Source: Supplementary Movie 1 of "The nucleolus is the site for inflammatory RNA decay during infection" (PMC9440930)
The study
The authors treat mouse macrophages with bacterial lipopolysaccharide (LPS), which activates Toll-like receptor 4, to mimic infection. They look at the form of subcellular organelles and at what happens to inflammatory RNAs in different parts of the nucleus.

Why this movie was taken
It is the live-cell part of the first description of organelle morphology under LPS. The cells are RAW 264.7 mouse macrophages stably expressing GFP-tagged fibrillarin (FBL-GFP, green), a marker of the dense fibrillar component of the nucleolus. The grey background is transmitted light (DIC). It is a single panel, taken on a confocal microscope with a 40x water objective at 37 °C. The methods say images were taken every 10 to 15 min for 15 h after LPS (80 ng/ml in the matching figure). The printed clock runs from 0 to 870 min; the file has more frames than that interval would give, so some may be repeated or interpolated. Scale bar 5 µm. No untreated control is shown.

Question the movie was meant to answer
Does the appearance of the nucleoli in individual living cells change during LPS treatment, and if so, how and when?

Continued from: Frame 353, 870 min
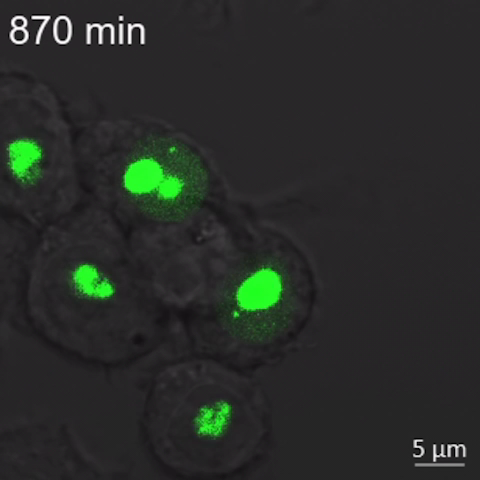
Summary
Nucleoli are condensates organised around rDNA and sustained by Pol I transcription. LPS signalling through TLR4 could alter their form via that transcription or via nucleolar proteins. At 0 min, FBL-GFP marks three compact nucleoli in the lower cell of the pair and two main bodies, one lobed, in the upper. For about five hours these moved, touched and separated without lasting change; most apparent losses reversed, so they were probably focus shifts. In the lower cell, two nucleoli joined at 300–345 min and were nearly round by 495. The third touched, separated by 450, then joined from 570–600, leaving one body that became broader and smoother by 795 and persisted to 870. The upper cell's lobed nucleolus looked rounder by 195 and 420, but its two nucleoli stayed distinct, meeting only at a narrow waist at 870. Its nucleoplasmic FBL-GFP rose slowly, stepped up at 510 and ended about 75% above the first hours; the lower cell's rose about 40%. A left-hand cell divided by 450, and a daughter kept a grainy, open nucleolus. The cells also ruffled, migrated and clustered.

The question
Partly. Nucleolar appearance changes in individual cells, gradually and not in synchrony. The clearest case is the lower cell: three bodies at 0 and 195 min, a connected mass at 420 that partly came apart, a teardrop at 630 and one large smooth body at 870, most likely through fusion. The upper cell shows rounder but still separate nucleoli. Roundness is not universal, since other cells have notched or grainy nucleoli at 870. Nucleoplasmic fibrillarin increases in both followed cells, but their nucleoli do not shrink, so this is not dispersal of the nucleoli. With only two cells followed throughout, saturated signal, one optical section and no untreated control, the movie cannot establish that LPS caused these changes: in untreated human cells nucleoli also become fewer and larger through the cell cycle, and a fusion takes hours to round up [PMC6879204].

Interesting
First, fibrillarin may be accumulating. The nucleoplasmic rise in the upper cell does not follow the size of its nucleolar profiles, as a focus effect should, and the lower cell's final body (5.1 by 3.7 µm) is larger than its three starting bodies would make (a sphere of about 3.3 µm). Rising FBL-GFP, nucleolar growth or nuclear flattening could each contribute, and saturation can enlarge a brightening body; confidence is moderate for the rise, low for its cause. Unsaturated z-stacks of endogenous fibrillarin and nascent rRNA, with and without LPS, would test it.

Second, contact does not ensure fusion: the upper cell's nucleoli met at 600 min and parted. In simulations the chromatin network hinders merging and makes a two-nucleolus state long-lived [PMC8613291]; here overlap could also mimic contact. Confidence is moderate. Fast three-dimensional imaging with labelled rDNA would separate these.

Third, a cell divided after seven hours of LPS, and its lower daughter's nucleolus stayed grainy almost seven hours later. The division is fairly certain; a cell-cycle or LPS effect on texture is speculative, as weak expression could reveal normal substructure. Lineage tracking with a cell-cycle reporter and matched expression would test this.

